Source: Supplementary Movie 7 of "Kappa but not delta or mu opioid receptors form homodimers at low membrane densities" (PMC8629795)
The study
The authors use live-cell fluorescence imaging to test whether opioid receptors pair up in the plasma membrane, and how this depends on receptor density.

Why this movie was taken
It films the control protein, the PDGFRα transmembrane domain (PDGFRTM), for comparison with the opioid receptors. A CHO cell co-expresses two versions: PDGFRTM-GFP (green) and SNAP-PDGFRTM labelled with the orange-red dye DY-549P1 (red). Green and red spots that overlap appear yellow. The method is PhotoGate: in a highly expressing cell, a 10-15 µm circle of membrane is bleached with a focused laser, unbleached molecules are given 5-20 s to diffuse in, and rings are bleached at its edge to limit their number. An iris then restricts illumination to the central area, and the movie is recorded with alternating excitation of the two colours. Single panel; the printed clock runs from 30 to 1440 ms, about 30 ms per frame. Scale bar 2 µm.

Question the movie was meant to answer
How do green- and red-labelled control molecules move, and how often and for how long do they overlap?

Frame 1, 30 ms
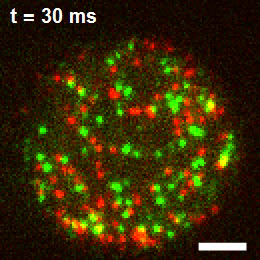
The basal plasma membrane of a living CHO cell carries two versions of one control protein, the PDGFRα transmembrane domain. This single helix lacks the receptor's ligand-binding and kinase domains, so it should drift in the lipid bilayer with little tendency to pair. Half the test is PDGFRTM-GFP, and the other half is SNAP-PDGFRTM carrying DY-549P1. Helices that pair should stay together and move as one, while helices that merely pass should share a diffraction-limited spot (roughly 250 nm) only briefly. This sets the chance-encounter baseline for judging opioid receptors.

At this moment the illuminated part of the bleached patch, about 9 µm across, has been partly repopulated by fluorescent helices. Spots crowd toward its rim and are sparse in the middle, as expected if unbleached molecules diffused in from surrounding membrane and have not yet evened out. Most GFP and DY-549P1 spots are separate, and many are resolvable singly; the larger, brighter ones probably hold several molecules. The overlaps sit mainly in the crowded periphery, where coincidence is likeliest. One frame cannot distinguish a dimer from two neighbours closer than the resolution limit, and because the two labels are excited alternately, fast molecules may shift between exposures. How long overlaps last will decide.

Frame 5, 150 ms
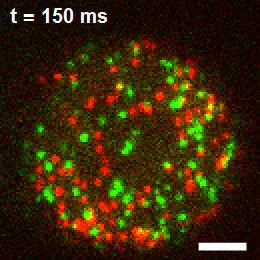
The helices are wandering laterally through the bilayer, and over these 120 ms the two labels both meet and part. Near the sparse centre, a PDGFRTM-GFP spot moves about 0.1-0.25 µm every 30 ms, roughly what a freely drifting single helix would do at a few tenths of a µm²/s. It starts nearly 1 µm from a DY-549P1 spot and ends partly overlapping it. That approach looks like a random walk bringing two molecules together, but one overlap cannot show whether they bind.

Other contacts are loosening: a compact overlap near the rim has broken into separate GFP and DY-549P1 spots alongside a smaller overlap. Another, in the upper interior, has lasted about 60 ms, which slow diffusion of close neighbours could still explain. The centre remains thinly populated, as expected, because helices moving this slowly would probably need many seconds to cross the patch.

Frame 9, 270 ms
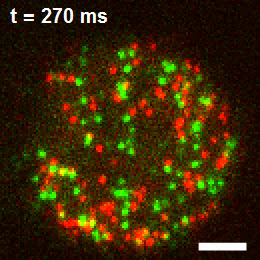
The helices keep meeting and parting, and the pair followed from the last interval now looks more like an encounter than a stable dimer. Near the sparse centre, the PDGFRTM-GFP and DY-549P1 spots merge almost completely by 180 ms. They then swap sides and are resolvable again by 240-270 ms, about 0.3 µm apart. They remain neighbours, so a re-encounter is likely: in two dimensions, diffusing molecules often revisit each other without binding. To the left of centre, another pair closes a gap of about 0.6 µm, overlaps by 240 ms and is already offset at 270 ms.

The bright, elongated GFP spot in the middle splits into dimmer spots that drift apart and partly back, so it was probably several nearby helices rather than one lasting oligomer. A few contacts last longer: an elongated one at the right rim persists to 240 ms before most of its overlap is lost at 270 ms. Crowding or slow, locally confined motion could explain it, but brief binding is not excluded.

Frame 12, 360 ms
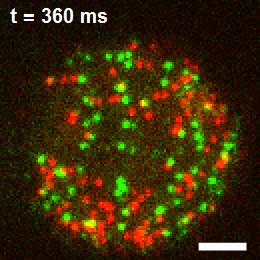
The helices keep colliding and separating, but some stay close enough that a single parting cannot rule out association. The pair near the sparse centre meets again: its GFP and DY-549P1 spots coincide at 300 ms, then swap sides and sit about 0.25 µm apart at 330-360 ms. Repeated re-encounter fits slow or locally confined diffusion. Their long proximity also leaves room for weak, brief binding, and alternating excitation could exaggerate their separation.

Left of centre, the GFP partner of the other pair resolves into two spots around the DY-549P1 molecule, so that contact held at least three labelled molecules. In the upper interior, a mixed cluster breaks into a small overlap and a separate GFP spot, while a nearby DY-549P1 spot gains a GFP neighbour. The GFP spots lower down gather into an elongated group that keeps changing shape, probably transient same-label crowding. The right-rim contact, small at 300 ms, re-forms at 330-360 ms as a GFP helix moves onto two DY-549P1 molecules that hardly move; its long life is therefore a series of visits, not one unbroken pairing.

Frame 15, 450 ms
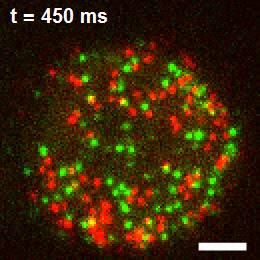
The control helices keep making and losing contacts, and the spread in overlap times is now clearer. Beside the lower-right crowd, a PDGFRTM-GFP and a DY-549P1 spot overlap at 390 ms, are side by side by 420 ms and are separate at 450 ms, as expected of molecules that collide without binding. In the upper interior, one overlap is lost by 390 ms while others form nearby, and the long-lived right-rim contact now largely resolves into adjacent GFP and DY-549P1 spots.

The pair near the sparse centre stays together longest: its spots turn around each other and overlap again at 450 ms, about 300 ms after first touching. Free diffusion does not forbid this. At the mobility measured here (about 0.1 µm²/s for GFP helices and 0.06 for DY-549P1 helices), unbound partners would typically drift about 0.45 µm apart in 300 ms, but roughly one pair in four would still be within 0.25 µm. A simple encounter therefore remains possible, alongside local confinement or weak binding.

The compact GFP group breaks into at least four spots, supporting transient same-label crowding over a stable oligomer.

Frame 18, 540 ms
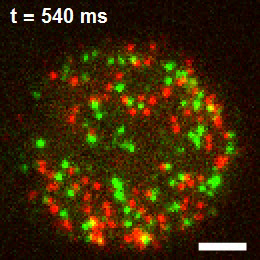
The helices keep exchanging neighbours, but their mobility is uneven, and that shapes how long contacts last. The pair near the sparse centre still overlaps at 480 ms, then its GFP and DY-549P1 spots sit side by side, about 0.25 µm apart, through 540 ms. Nearly 400 ms of proximity without steady co-movement is long but within reach of slow free diffusion; shared confinement or weak intermittent binding could also produce it.

In the upper interior, an overlap opens by 480 ms into adjacent spots that stay close. A brief overlap in the lower-right crowd has separated by 510 ms, while below the centre another GFP and DY-549P1 pair closes from about 0.5 to 0.25 µm. Two DY-549P1 spots right of centre hardly move, so slow neighbours can linger together without binding.

The GFP group I described as breaking up regathers into an elongated cluster, so its members share a small membrane region longer than I implied; cytoskeletal corralling or weak clustering could explain this.

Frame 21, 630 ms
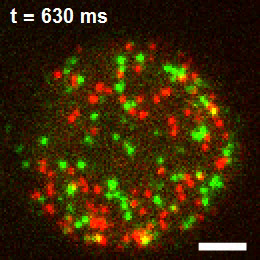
The control helices are behaving mostly as brief colliders: both pairs I had been following touch again and then move apart further. The PDGFRTM-GFP and DY-549P1 spots near the sparse centre coincide almost fully at 570 ms, sit edge to edge at 600 ms and are about 0.45 µm apart by 630 ms. That clear separation after nearly 500 ms together argues against a stable dimer, though weak intermittent binding within a shared membrane domain would look similar. The pair below the centre also overlaps at 570 ms and is about 0.5 µm apart by 630 ms, close to what unbound diffusion at a few tenths of a µm²/s allows.

Not every contact is so short. At the lower left, a GFP and a DY-549P1 spot stay partly overlapped from 570 to 630 ms, and overlaps at the right and bottom rim persist, but crowding there could hide partner exchange. The elongated GFP group loosens into a chain with nearby GFP spots, again favouring several mobile helices over one oligomer.

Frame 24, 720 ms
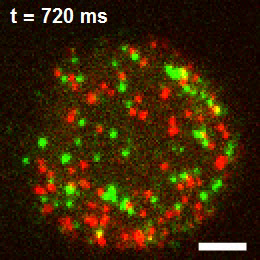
The control helices keep re-encountering neighbours without clear evidence of lasting pairing. The pair near the sparse centre closes from about 0.45 to 0.3 µm at 660 ms, but by 690 ms the PDGFRTM-GFP signal is gone and the DY-549P1 spot remains alone. Probable causes are GFP bleaching or blinking, or a fast step away, so this loss cannot be scored as unbinding. Below the centre, the other pair hovers 0.3-0.45 µm apart without merging, as confined neighbours might.

A DY-549P1 molecule steps about 0.4 µm into the lower end of the GFP chain and overlaps it at 690-720 ms, while the upper GFP spots regather into a compact group. Repeated regathering favours local confinement or weak clustering over purely free mixing. The lower-left overlap opens by 690 ms and re-forms at 720 ms, so its earlier persistence was not a fixed union. Bottom-rim overlap shrinks by 720 ms, whereas the right-rim overlap largely persists; crowding could hide partner exchange there.

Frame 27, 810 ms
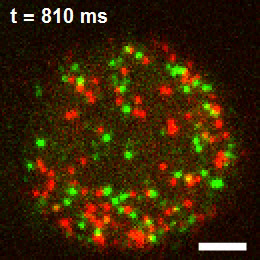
The control helices keep trading partners, with contact lifetimes still uneven. In the mixed cluster right of centre, a DY-549P1 spot overlaps the PDGFRTM-GFP group at 720 ms, sits beside it by 750 ms and is about 0.4 µm from the nearest GFP by 810 ms, as expected of a collision without stable binding. The lower-left overlap loosens again into neighbouring spots. The pair below the centre, which had hovered without merging, closes from about 0.35 µm to partial overlap at 780 and 810 ms, consistent with confined neighbours re-encountering. In the lower-right crowd, one overlap instead lasts from 750 through 810 ms while barely moving; slow diffusion or brief binding could explain that.

The compact GFP group opens again into several spots, some flanking a DY-549P1 molecule, further evidence of mobile helices rather than an oligomer. Left of centre, an isolated bright GFP spot vanishes between 780 and 810 ms, probably by bleaching or blinking, so tracks can end without molecules parting.

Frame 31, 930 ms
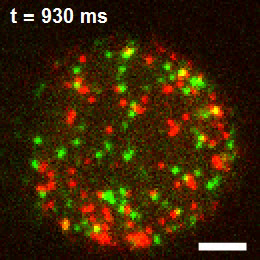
The helices keep meeting and parting, and the pair below the centre completes another full cycle. Its PDGFRTM-GFP and DY-549P1 spots separate to almost 0.5 µm by 840 ms, stay apart through 870-900 ms, then overlap again at 930 ms. Such rapid returns fit slowly diffusing or confined neighbours better than one stable dimer, although weak rebinding could look the same.

In the upper interior, a GFP molecule closes on DY-549P1 neighbours and partly overlaps them by 900-930 ms. The lower-right overlap persists but becomes lopsided after 840 ms, with GFP at the edge of a DY-549P1 group, so a fixed one-to-one pair is less likely. An upper-right rim overlap lasts from 840 to 930 ms, where brief binding and crowding remain indistinguishable. The GFP spot at the centre hardly moves despite having no visible DY-549P1 partner, showing that slowness need not come from cross-label pairing.

The isolated GFP spot that vanished left of centre brightens again at nearly the same place through 840-900 ms. Blinking therefore probably explains its loss better than bleaching, and a missing GFP signal need not mean that the helix has gone.

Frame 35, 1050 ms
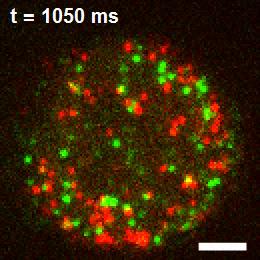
The helices keep colliding and parting, but the pair below the centre now makes its steadiest contact so far. Its PDGFRTM-GFP and DY-549P1 spots stay within 0.2 µm of each other from 930 to 1050 ms. Both shift about 0.2 µm the same way until 990 ms; then the DY-549P1 molecule turns back while the GFP helix continues past it and ends on its other side. Over the whole contact GFP moves about 0.35 µm and DY-549P1 only about 0.15 µm. This looks more like a slow pass than two helices moving as one, though brief, weak binding during the shared shift is not excluded.

Elsewhere contacts dissolve: a right-rim overlap opens by 1050 ms into spots about 0.4 µm apart, and the overlap near the bottom rim becomes GFP at the edge of a DY-549P1 group. Two touching GFP spots at the lower left also separate by 0.6 µm, so same-label encounters behave similarly.

The slow GFP spot at the centre stays bright until 1020 ms, then disappears in one step, probably by bleaching or blinking; this again shortens tracks without unbinding.

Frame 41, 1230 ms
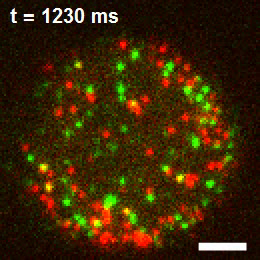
The control helices now show both outcomes clearly: quick encounters, and a few contacts lasting over 100 ms. The pair below the centre opens at 1080 ms, hovers about 0.3 µm apart, partly overlaps at 1170-1200 ms and opens again. Its 120 ms overlap therefore did not lead to fixed union, though weak rebinding remains possible. Right of it, PDGFRTM-GFP and DY-549P1 spots up to 0.45 µm apart meet by 1170 ms, coincide at 1200 ms and emerge with sides swapped at 1230 ms, as in a brief collision.

Two contacts fit that picture less well. Beside the lower edge of the compact GFP group, a mixed spot stays overlapped from 1080 to 1230 ms, within 0.1 µm from 1110 ms, and barely moves. Its DY-549P1 molecule was already nearly still for about 300 ms while GFP lay beside it, so its slowness did not begin with the overlap; trapping of both helices or local binding could hold them. In the lower-right crowd, a mixed spot leaves a DY-549P1 group and stays overlapped through 1230 ms, perhaps a brief association. Right of centre, the DY-549P1 cluster disperses into spots 0.8 µm apart, so same-label crowding is reversible too.

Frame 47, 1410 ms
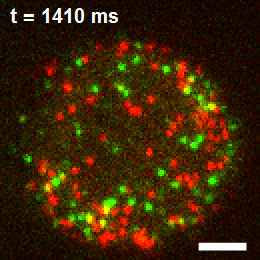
The control helices still behave mainly as colliders, and the contacts that stood out at 1230 ms have ended. Beside the compact GFP group, PDGFRTM-GFP and DY-549P1 stay within 0.2 µm to 1290 ms; the GFP spot then moves off to about 0.3 µm by 1410 ms, leaving a DY-549P1 molecule that has hardly moved. In the lower-right crowd, the mixed spot that had left a DY-549P1 group holds to 1290 ms and opens into side-by-side spots about 0.3 µm apart at 1320 ms. Farther right, the pair that had just swapped sides moves as much as 0.75 µm apart.

The pair below the centre partly overlaps at 1260 ms. Its GFP signal almost fades at 1290 ms, and a bright GFP spot then appears about 0.35 µm from the DY-549P1 molecule and retreats to 0.55 µm. This is either the same helix after a blink or a different one, so the parting is probable rather than certain. Directly below the GFP group, another overlap loses its GFP signal at 1320 ms, and GFP overlaps a neighbouring DY-549P1 spot by 1350 ms; blinking or arrival of a new helix could explain that too.

Right-rim overlap persists from 1350 to 1410 ms, where crowding is high. Right of centre, a lone DY-549P1 spot is essentially immobile, so a still partner alone could prolong some contacts.

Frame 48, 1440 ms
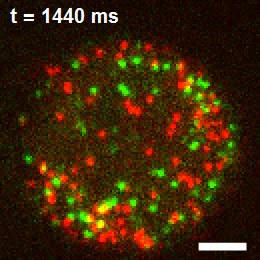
In this last 30 ms step, the control helices are still changing neighbours. The right-rim overlap that had held since 1350 ms loosens into adjacent PDGFRTM-GFP and DY-549P1 spots around a smaller mixed one, so that contact was at least partly crowding. In the upper interior, a lone DY-549P1 spot gains an overlapping GFP helix, while the GFP neighbour it already had stays about 0.5 µm away. The pair below the centre remains a little over 0.5 µm apart.

Three GFP spots right of centre become one compact spot that is not clearly brighter, so bleaching, blinking or fast steps are more likely than oligomerisation. Overlap persists below and along the compact GFP group, where density is high.

Over 1.4 s, about three-quarters of the measurable contacts lasted under 150 ms. Across the whole field, about 15% of GFP spots lie within 0.2 µm of a DY-549P1 spot at any moment, no more than the 16-17% found when one label is displaced by 0.5-0.9 µm. Contact durations also match displaced tracks. The control therefore looks largely unpaired, with chance encounters prolonged by slow or still molecules; rare or very brief binding cannot be excluded.

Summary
The PDGFRα transmembrane helix drifts in the basal membrane of a CHO cell without the receptor's ligand-binding or kinase domains, so meetings between PDGFRTM-GFP and DY-549P1-labelled SNAP-PDGFRTM should be mostly chance. At 30 ms, helices are crowded toward the rim of the illuminated field and sparse in its middle, as expected if unbleached molecules entered from surrounding membrane, and that gradient persists to 1440 ms. Helices typically moved 0.05-0.2 µm per frame (about 0.1 µm²/s for GFP and 0.06 for DY-549P1), but a few DY-549P1 spots hardly moved. Near the centre, one pair met by 150-180 ms, parted and re-met several times, and was about 0.45 µm apart at 630 ms before its GFP signal vanished by 690 ms. Another pair overlapped from 930 to 1050 ms but moved together only for the first 60 ms, and was probably apart by 1410 ms. A right-rim contact lasted from 30 to about 390 ms with a gap near 270-300 ms. Together, this suggests mainly transient encounters, prolonged by crowding and slow or still molecules.

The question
Largely, for this cell. The helices move laterally with uneven mobility. At any moment about 15% of GFP spots lie within 0.2 µm of a DY-549P1 spot, no more than the 16-17% expected by chance (one label displaced by 0.5-0.9 µm); adding artificial pairs raised this clearly, so substantial pairing should have shown. Contacts that could be tracked lasted a median of 90 ms, and about a quarter lasted 150 ms or more; displaced tracks gave similar numbers and durations. Long contacts therefore do not by themselves show binding. These durations are approximate, because GFP blinking and bleaching end tracks, crowding hides partner exchange, and alternating excitation can shift fast molecules. Very brief binding could also hide: dopamine D2 receptor dimers last about 68 ms in other work (PMC5913388). As a comparison, the same measure finds about twice the chance overlap in one of the paper's three opioid-receptor PhotoGate movies and no excess in the other two. Three cells at unmatched density cannot settle that difference.

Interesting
First, a DY-549P1 group right of centre occupies nearly the same place at 360, 720, 1050 and 1440 ms, although its members rearrange, and a lone DY-549P1 spot nearby is immobile. They could mark cytoskeletal corrals, clathrin-coated pits or dye stuck to the coverslip. I am fairly sure of the slow molecules, unsure of the cause. Clathrin or actin markers, actin disruption and dye-treated cells lacking SNAP could separate these.

Second, GFP helices below the centre repeatedly disperse and regather, while their group shifts by roughly 0.6 µm over the movie. A moving confinement zone or weak clustering is possible, but changing membership could look similar; confidence is low to moderate. Faster single-particle tracking and simulations at matched density would test this.

Third, the same pairs repeatedly re-encounter. Actin fences do confine membrane proteins transiently in other cells (PMC5500227), but here mean-square displacement rises almost linearly to about 300 ms, so slow free diffusion may be enough. I am fairly sure of the returns and doubtful that confinement is needed. Faster tracking, and joint displacements compared with an unrelated transmembrane helix and a forced dimer, would separate confinement from binding.

